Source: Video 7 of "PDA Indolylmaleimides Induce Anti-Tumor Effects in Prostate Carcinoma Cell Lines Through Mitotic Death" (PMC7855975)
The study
The authors compare how two synthetic indolylmaleimide compounds, PDA-66 and PDA-377, affect two human prostate carcinoma cell lines (PC-3, LNCaP) and one canine line (CT1258) in culture. The compounds are dissolved in DMSO, so cells given DMSO alone are the controls.

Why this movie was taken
It is one of a set of live cell imaging movies of the three lines with compound or with DMSO alone. From the file order it is most likely the canine CT1258 line with 0.1% DMSO and no compound, but the frames carry no label and the published numbering differs from the supplementary list, so line and treatment are not certain. Cells were seeded at 10,000 per well in a 96-well plate before treatment. Single greyscale panel with no fluorescent marker described; one image every 15 min for 72 h at 37°C, 5% CO2. The printed clock starts at zero and ends at 3 days. Scale bar 0 to 250 µm.

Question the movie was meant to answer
How do the number, shape and behaviour of the cells in this field compare over 72 h with those in the other conditions?

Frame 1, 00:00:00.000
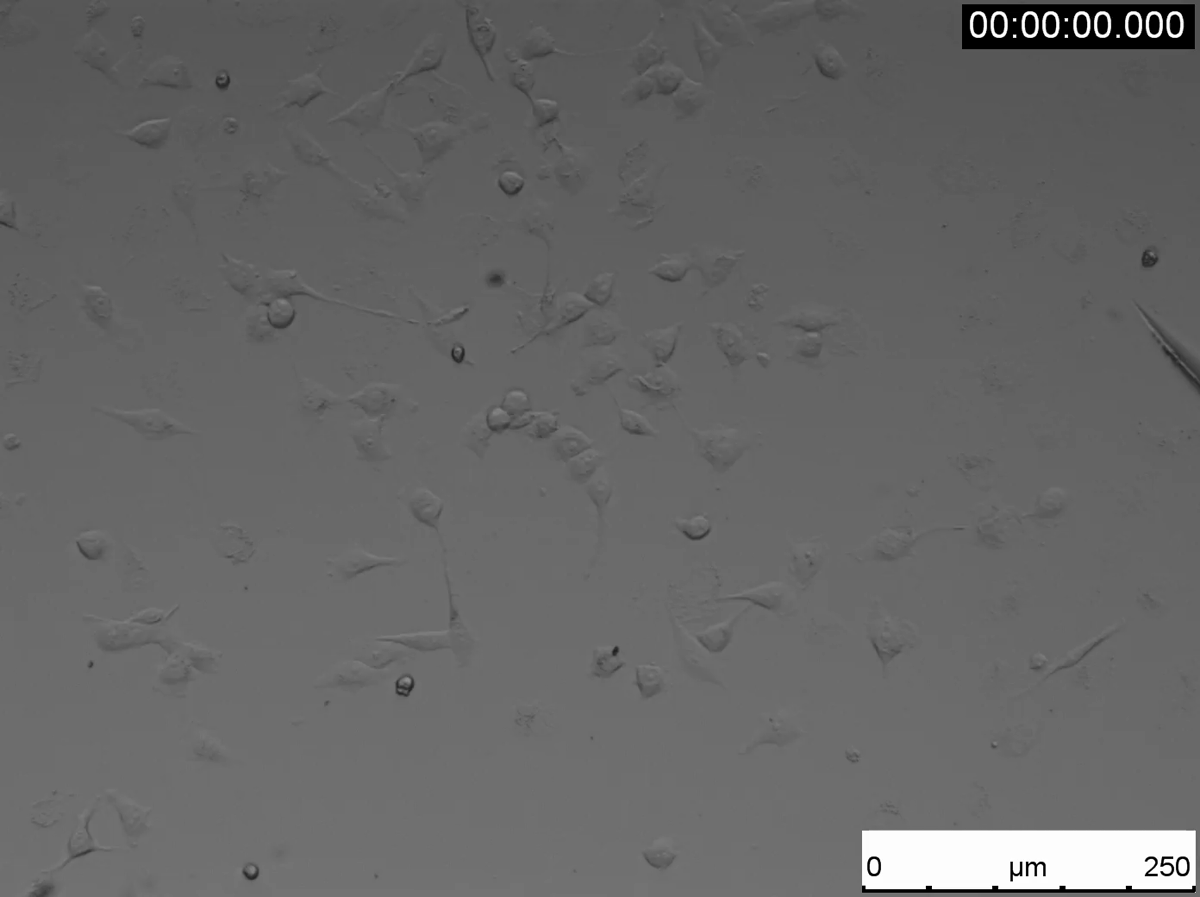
These are prostate carcinoma cells growing attached to the floor of a culture well, probably the canine CT1258 line in 0.1% DMSO, though the frame cannot confirm line or treatment. Adherent carcinoma cells normally grip the substrate through integrin adhesions, spread and crawl with actin, and use microtubules for cell shape, transport and the mitotic spindle. To divide, they round up, split and spread again. PDA-66 and PDA-377 are analogues of a GSK-3 inhibitor, but in leukaemia cells PDA-66 barely inhibited GSK-3, and it destabilises microtubules in other cells (PMC5085236). A compound could therefore block mitosis or alter shape and survival. A solvent control would show what the cells do without it.

The population is attached but sparse, with ample free substrate for growth. Most cells have spread into thin polygons or spindles that barely alter the transmitted light. Faint granular patches among them could be extremely flat cells or residue left on the substrate; one frame cannot separate these. Several cells extend processes tens of micrometres long, one reaching a neighbour, which suggests active polarity or trailing tails left by migration. Others touch in small clusters and a curved chain, perhaps descendants of recent divisions or cells that settled together. A few are smooth spheres, either mitotic or poorly attached. The small, dark, refractile bodies are probably dead cells or debris from before filming, so they are not evidence of a treatment effect.

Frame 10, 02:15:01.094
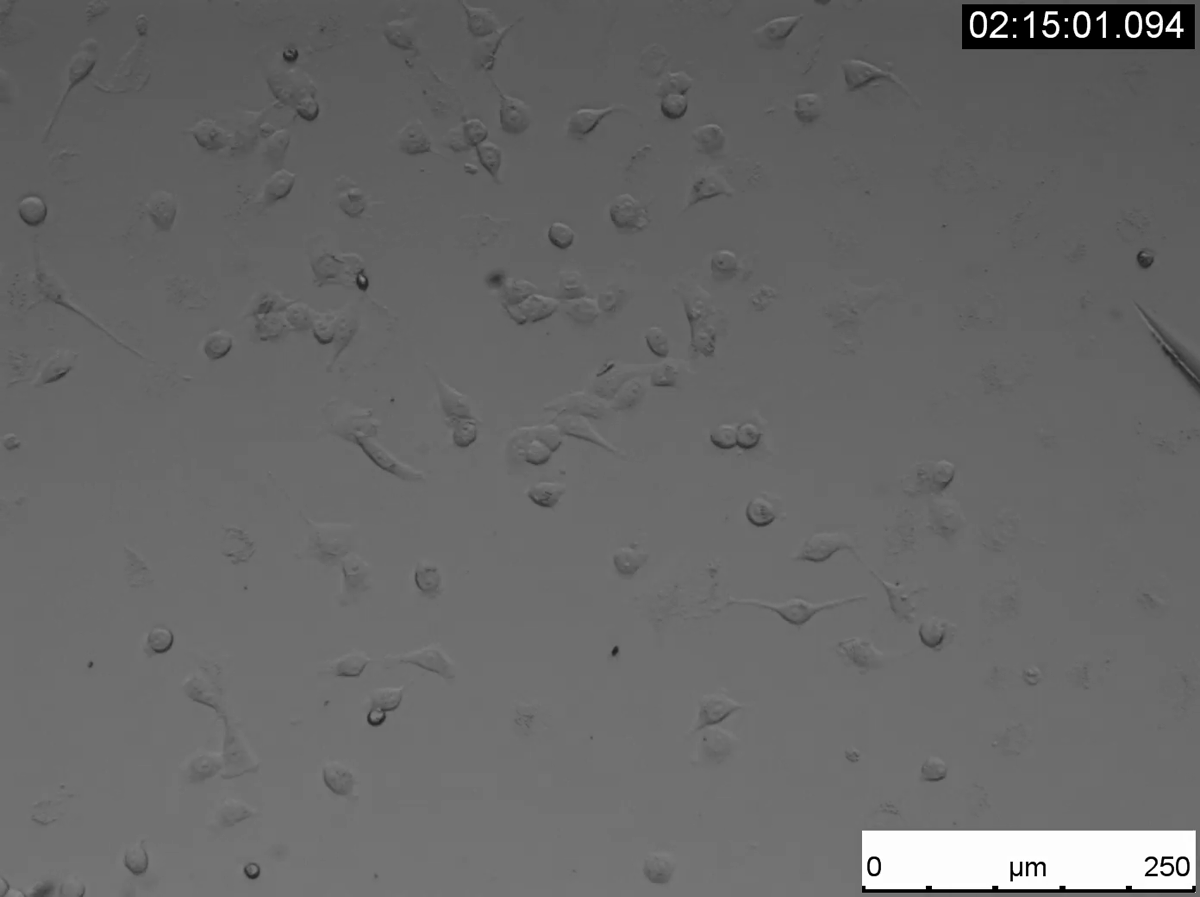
The cells are highly motile and some are cycling. Most have changed place and neighbours within 2 h; the curved chain has broken up and new clusters have formed, so contacts are short-lived. Long processes come and go: the long tail below the centre was gone by 45 min, while another cell now stretches two opposite arms. This probably reflects cycles of actin-driven protrusion, adhesion and actomyosin retraction.

A large sphere right of the central cluster, present by 45 min, has two overlapping lobes by 01:30, as expected for mitosis and cytokinesis. The two smaller round cells lie apart at 01:45 and touch again now, so daughters can separate and meet again. A second large sphere, in the central cluster, carries a bar across its middle at 01:45, probably chromosomes aligned at metaphase. By 02:00 it is a group of smaller round lobes, and the cells there are already flattening. More cells now look compact; retraction during migration, mitosis or early treatment stress could each contribute.

Many of the faint granular patches have not moved, so they are probably residue or membrane left behind rather than very flat cells.

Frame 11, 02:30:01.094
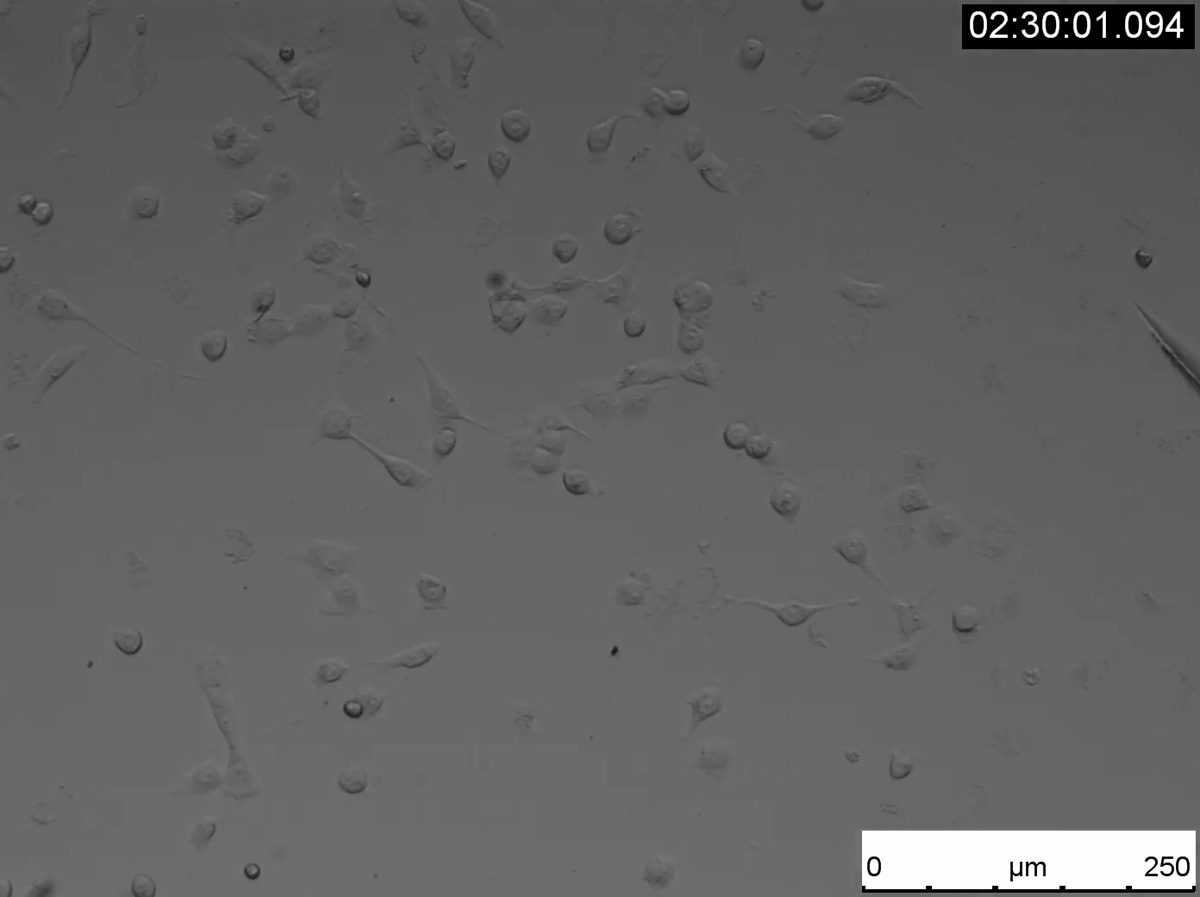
The population keeps cycling and crawling at the same time. Near the left edge, one of the ambiguous spheres has been replaced within 15 min by two smaller, touching round cells, so it was very probably mitotic and has just gone through cytokinesis. The earlier daughter pair right of the central cluster is still rounded and touching, only turned slightly, while the presumed pair inside the cluster stays flat. Respreading therefore takes longer than the split itself, probably because integrin adhesions must be rebuilt.

Several compact cells moved 20-25 µm, in different directions, so this is probably crawling with weak adhesion rather than fluid drift. That makes poor health a less likely explanation for their compact shape. Left of the central cluster, a spindle cell has pulled away from its neighbour but remains joined by a thin tether, probably a tail that has not yet released. The two-armed cell barely moved, perhaps held by opposing adhesions.

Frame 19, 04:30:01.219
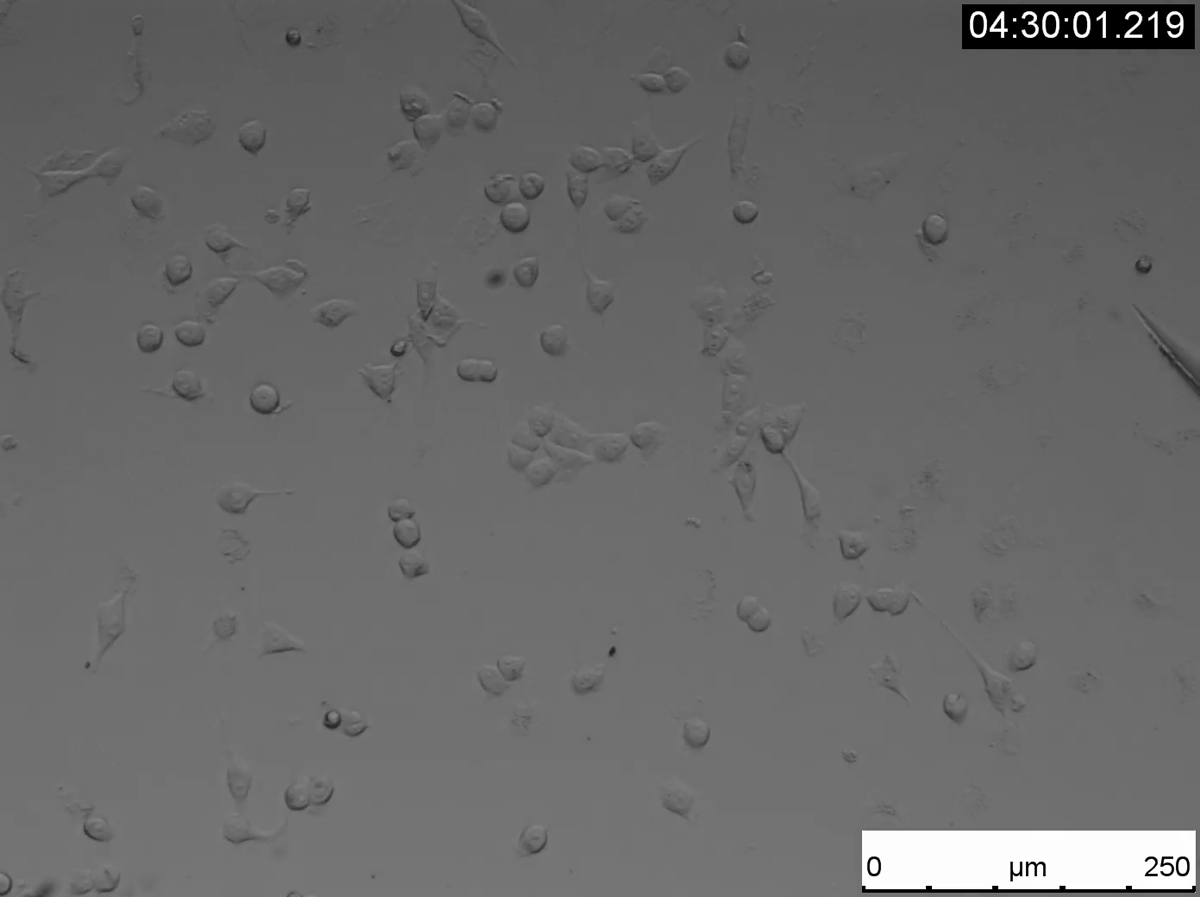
The population keeps dividing while contacts form and dissolve, so growth and motility both look intact. The large sphere above the central group stayed round from 02:30 to 03:45, then became two joined cells by 04:15 that are already flattening. Mitotic cells normally round up by loosening adhesions and stiffening their actomyosin cortex. A second sphere, lower and to the right, became a touching pair over the same half hour. Left of centre, a round cell has pinched into two lobes, probably late cytokinesis driven by an actomyosin ring.

Not every touching pair is a pair of daughters: the one in the short column left of the central island came together between two separate cells from 03:30 to 03:45. Below centre, cells gathered into a flat island by 04:15, probably through collision and temporary cell-cell adhesion rather than division alone. The two-armed cell had lost its symmetric stretch by 03:15, so that state was transient. Many other cells remain compact yet relocate, so weak spreading still doesn't imply damage.

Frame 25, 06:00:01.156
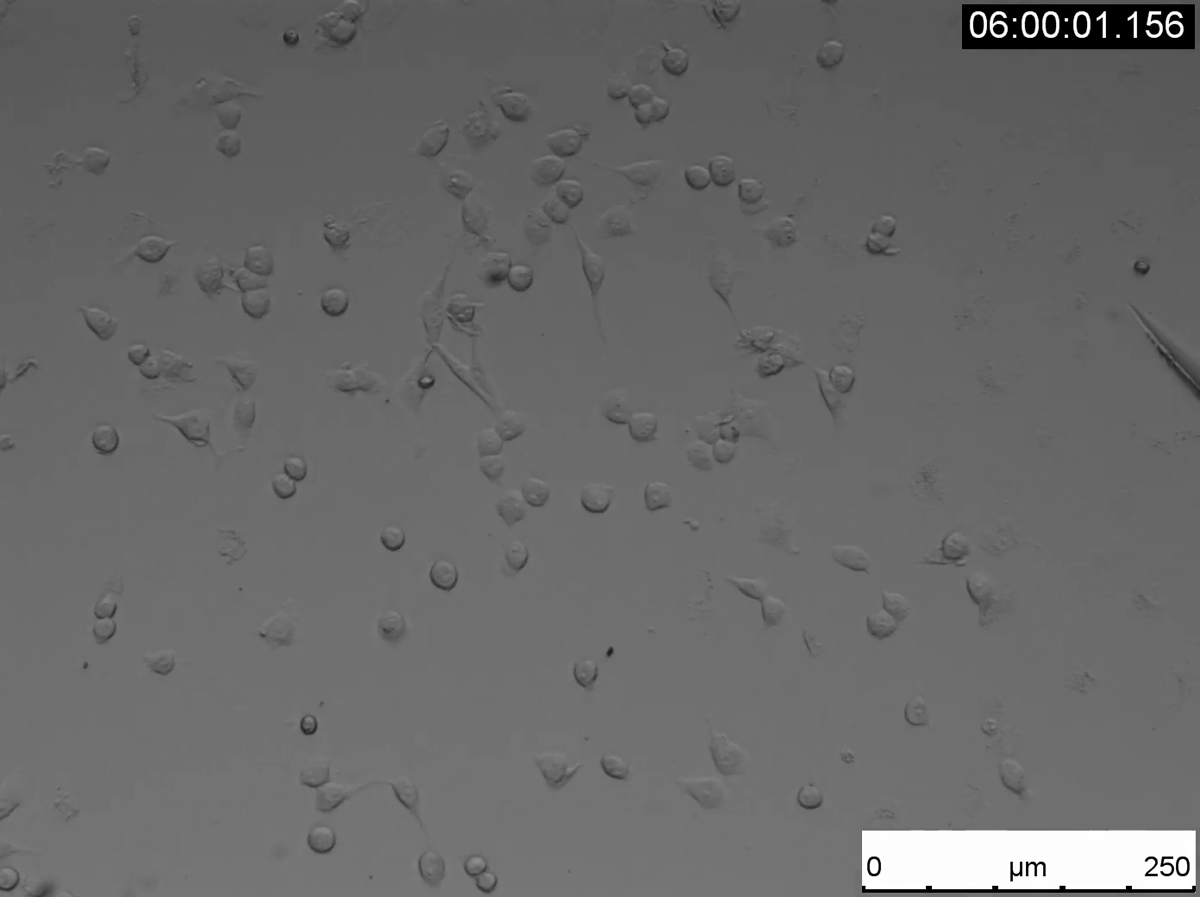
Division is now frequent, and single cells can be followed through it, so cells are completing mitosis here. Left of the central group, a spread triangular cell rounds by 05:00, stays spherical at 05:15, is two joined cells by 05:30 and has flattened by 06:00. Nearby, a crawling cell retracts its long tail, becomes a sphere by 05:30 and is a fresh pair now. At least two other spheres, at the left and lower edges, also split in the last 15 min. Rounding probably gives the spindle room, and splitting within one interval fits a spindle that assembles and satisfies its checkpoint.

A sphere that split by 04:45 has daughters that are already spread and separating, so readhesion takes roughly 30 to 60 min.

The flat central island has broken into a loose arc of compact cells, supporting transient cell-cell contacts. Frequent division without obvious new cell death fits a solvent control, but cannot exclude a slow-acting compound.

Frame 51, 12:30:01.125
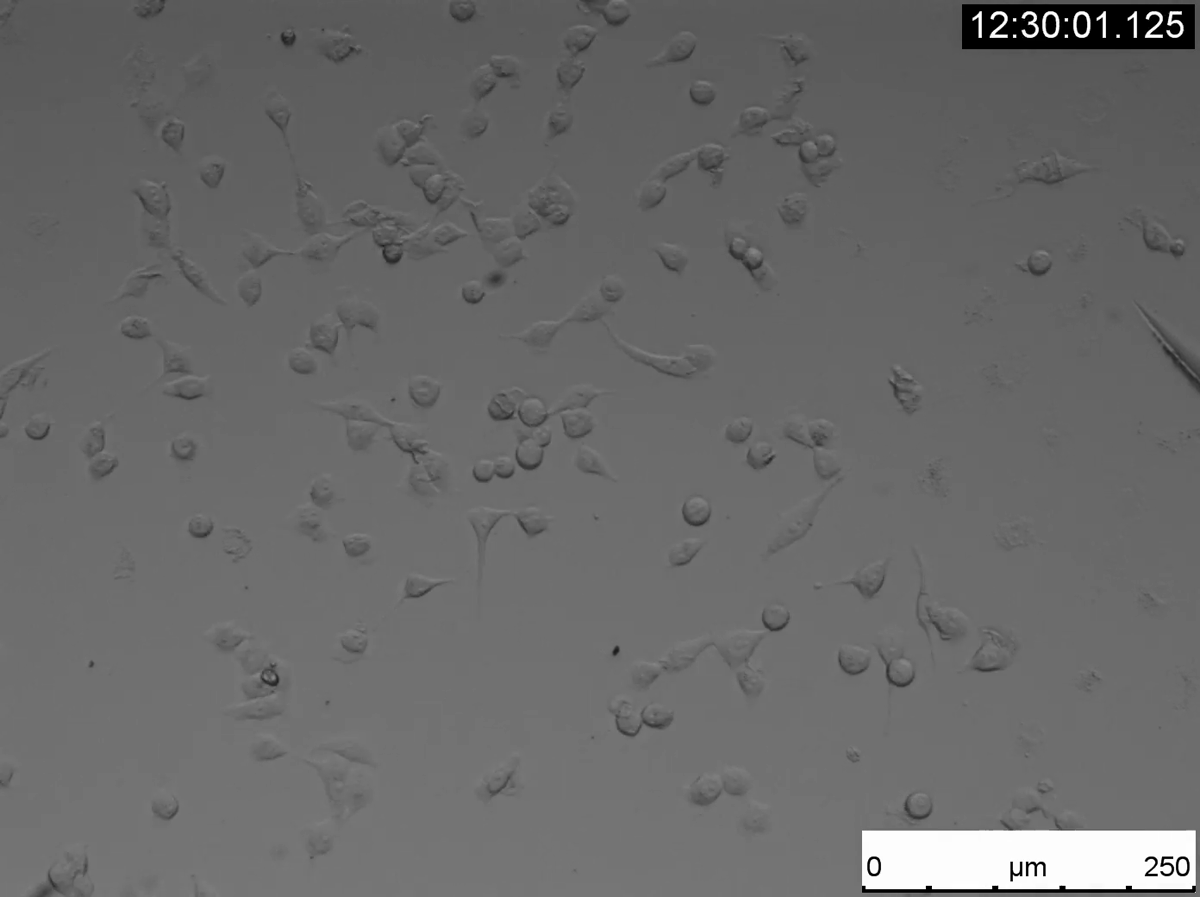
The population is still growing and spreading into free substrate. The field holds roughly a quarter more cells than at 6 h, and several have moved into the nearly empty area toward the scratch. Large spheres and small, touching round pairs recur throughout, including pairs in and above the central cluster now, so cells are probably still entering and completing division, though I have not traced individual lineages here.

Contacts keep turning over: a central island assembles by 10:15 and has been rearranged by 11:30, while a three-armed cell left of centre stays stretched from 8:15 to 9:45, then lets go. Cells now form strands, some joined by long processes, probably microtubule-supported and tensioned by actomyosin.

The few dark bodies have not obviously multiplied. One at lower left stays put until 10:15, then shifts and lies among newly gathered cells, which probably dragged it by adhesion; engulfment is possible. A few cells look knobbly, but the clearest one, right of centre, seems to have moved about 60 µm toward the scratch between 10:45 and 12:15. It is therefore probably alive, and widespread toxicity is not evident.

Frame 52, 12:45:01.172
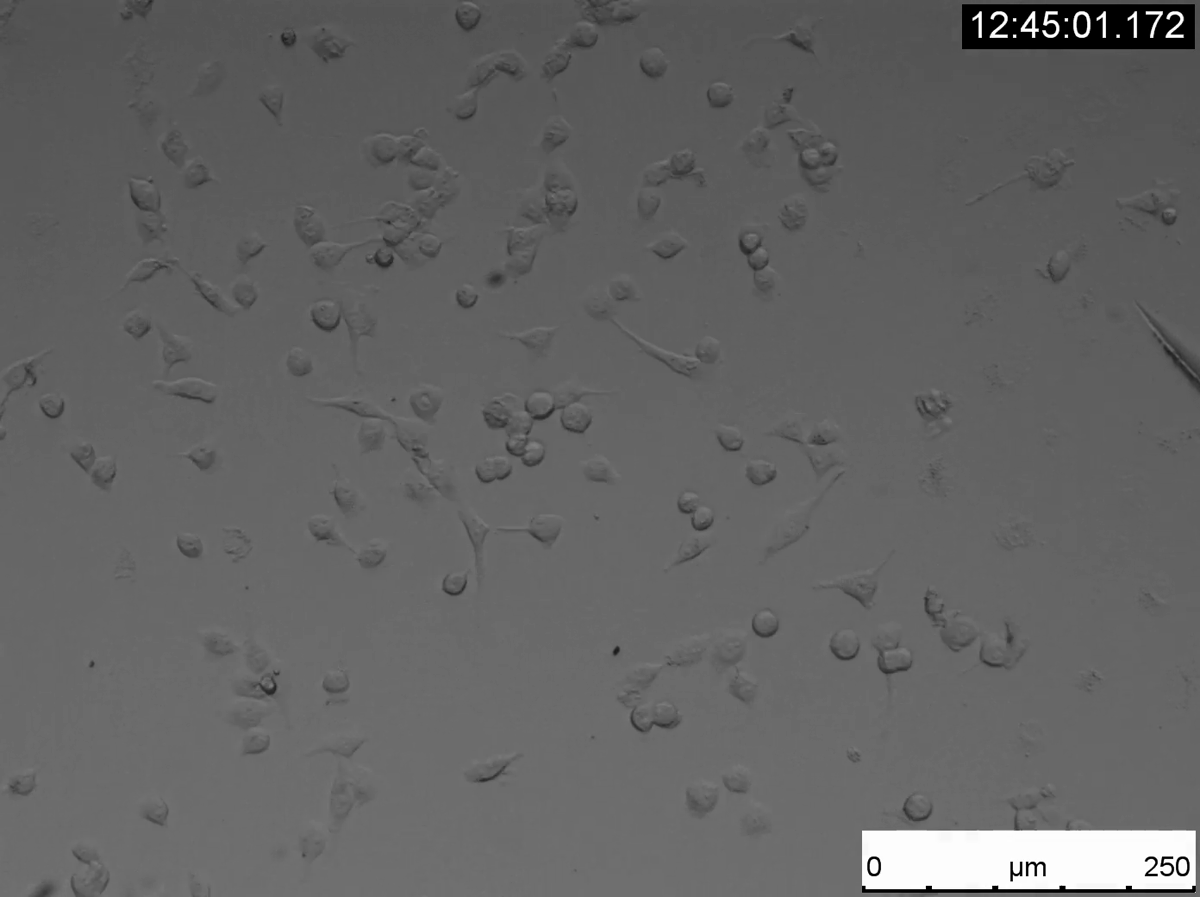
The population is still pushing cells through cytokinesis while it crawls. The isolated sphere right of the central cluster has become two touching round cells within 15 min, each smaller than the parent, as expected when one cell's volume is shared. Lower right, another sphere now has two lobes, so it is probably caught during or just after furrow ingression by an actomyosin ring. The large sphere low in the central cluster may also have split, but crowding hides its lineage. Other spheres, including one just left of the two-lobed cell, remain undivided; they could be mitotic or simply rounded.

Contacts yield to traction just as quickly: below the central cluster, two cells have moved apart but stay joined by a thin straight tether, while the three-cell chain above the cluster has broken. At right, a spindle cell has become compact and knobbly with one long tail, more likely retraction than death, though early blebbing remains possible.

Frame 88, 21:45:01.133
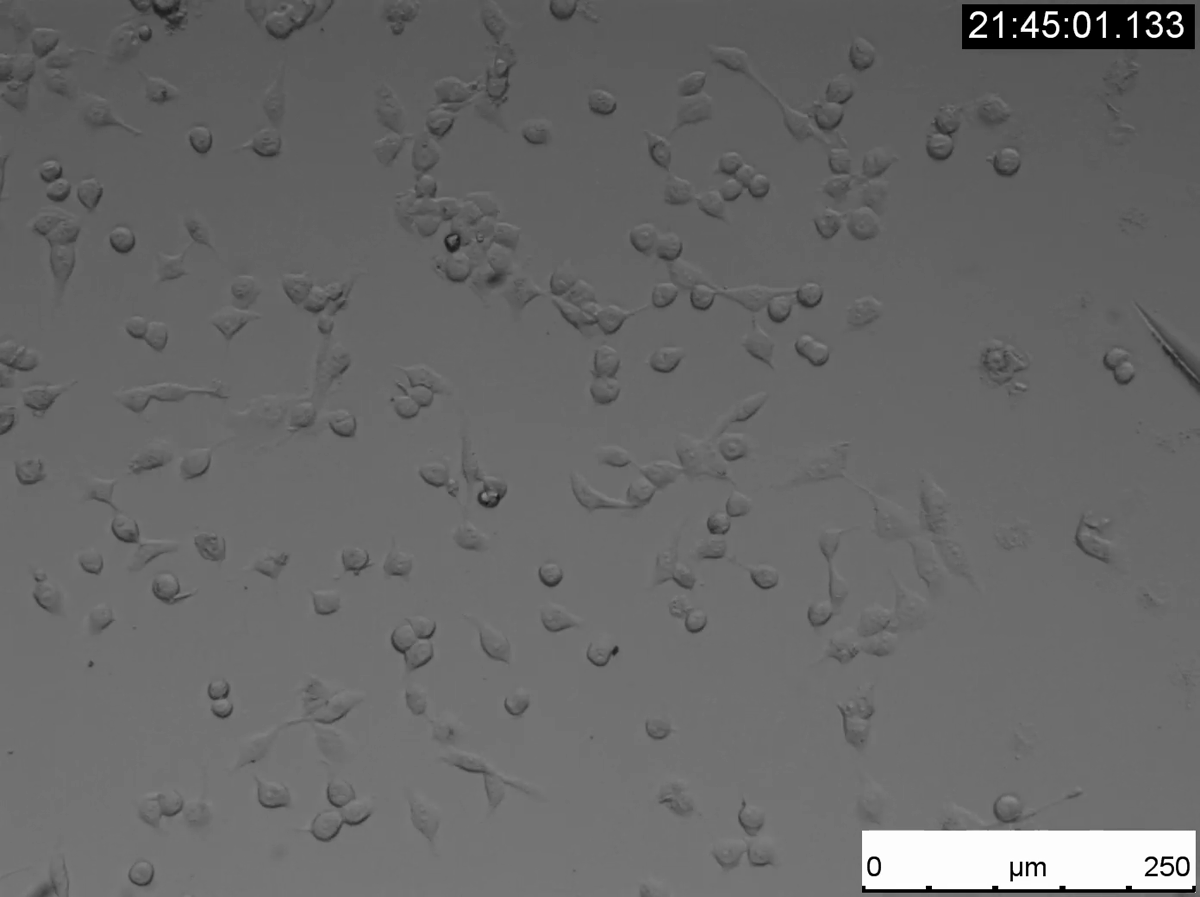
The population is now clearly expanding: the field holds about a fifth more cells than at 12:45, and small, touching round pairs keep appearing, so division is probably outpacing loss, though migration into the field could contribute. Beside the scratch, a cell present by 18:45 is still a lone sphere at 21:00 and is now a touching pair. The sparse margin is therefore being both colonised and populated by local division.

Cells keep assembling into chains and breaking them: the diagonal chain of 15:45 to 17:15 has been replaced by a longer strand running out from the upper cluster.

Crawling cells also seem to clear residue. A crescent-shaped patch lower left of centre is intact at 15:30, is covered by a cell by 15:45, and has gone by 17:15. The cell crawls away with a matching ridge on it, so it probably picked the patch up, on its surface or inside.

Below the centre, one cell dies beside a division. A sphere with a metaphase-like bar at 19:00 splits by 19:15 against a spread neighbour. At 19:30 one of these cells is a mass of blebs, probably the neighbour, though a daughter is possible. The mass tightens into a dense body by 21:00 and moves with a stretched cell, as expected of apoptosis. Isolated loss amid growth argues against strong toxicity so far.

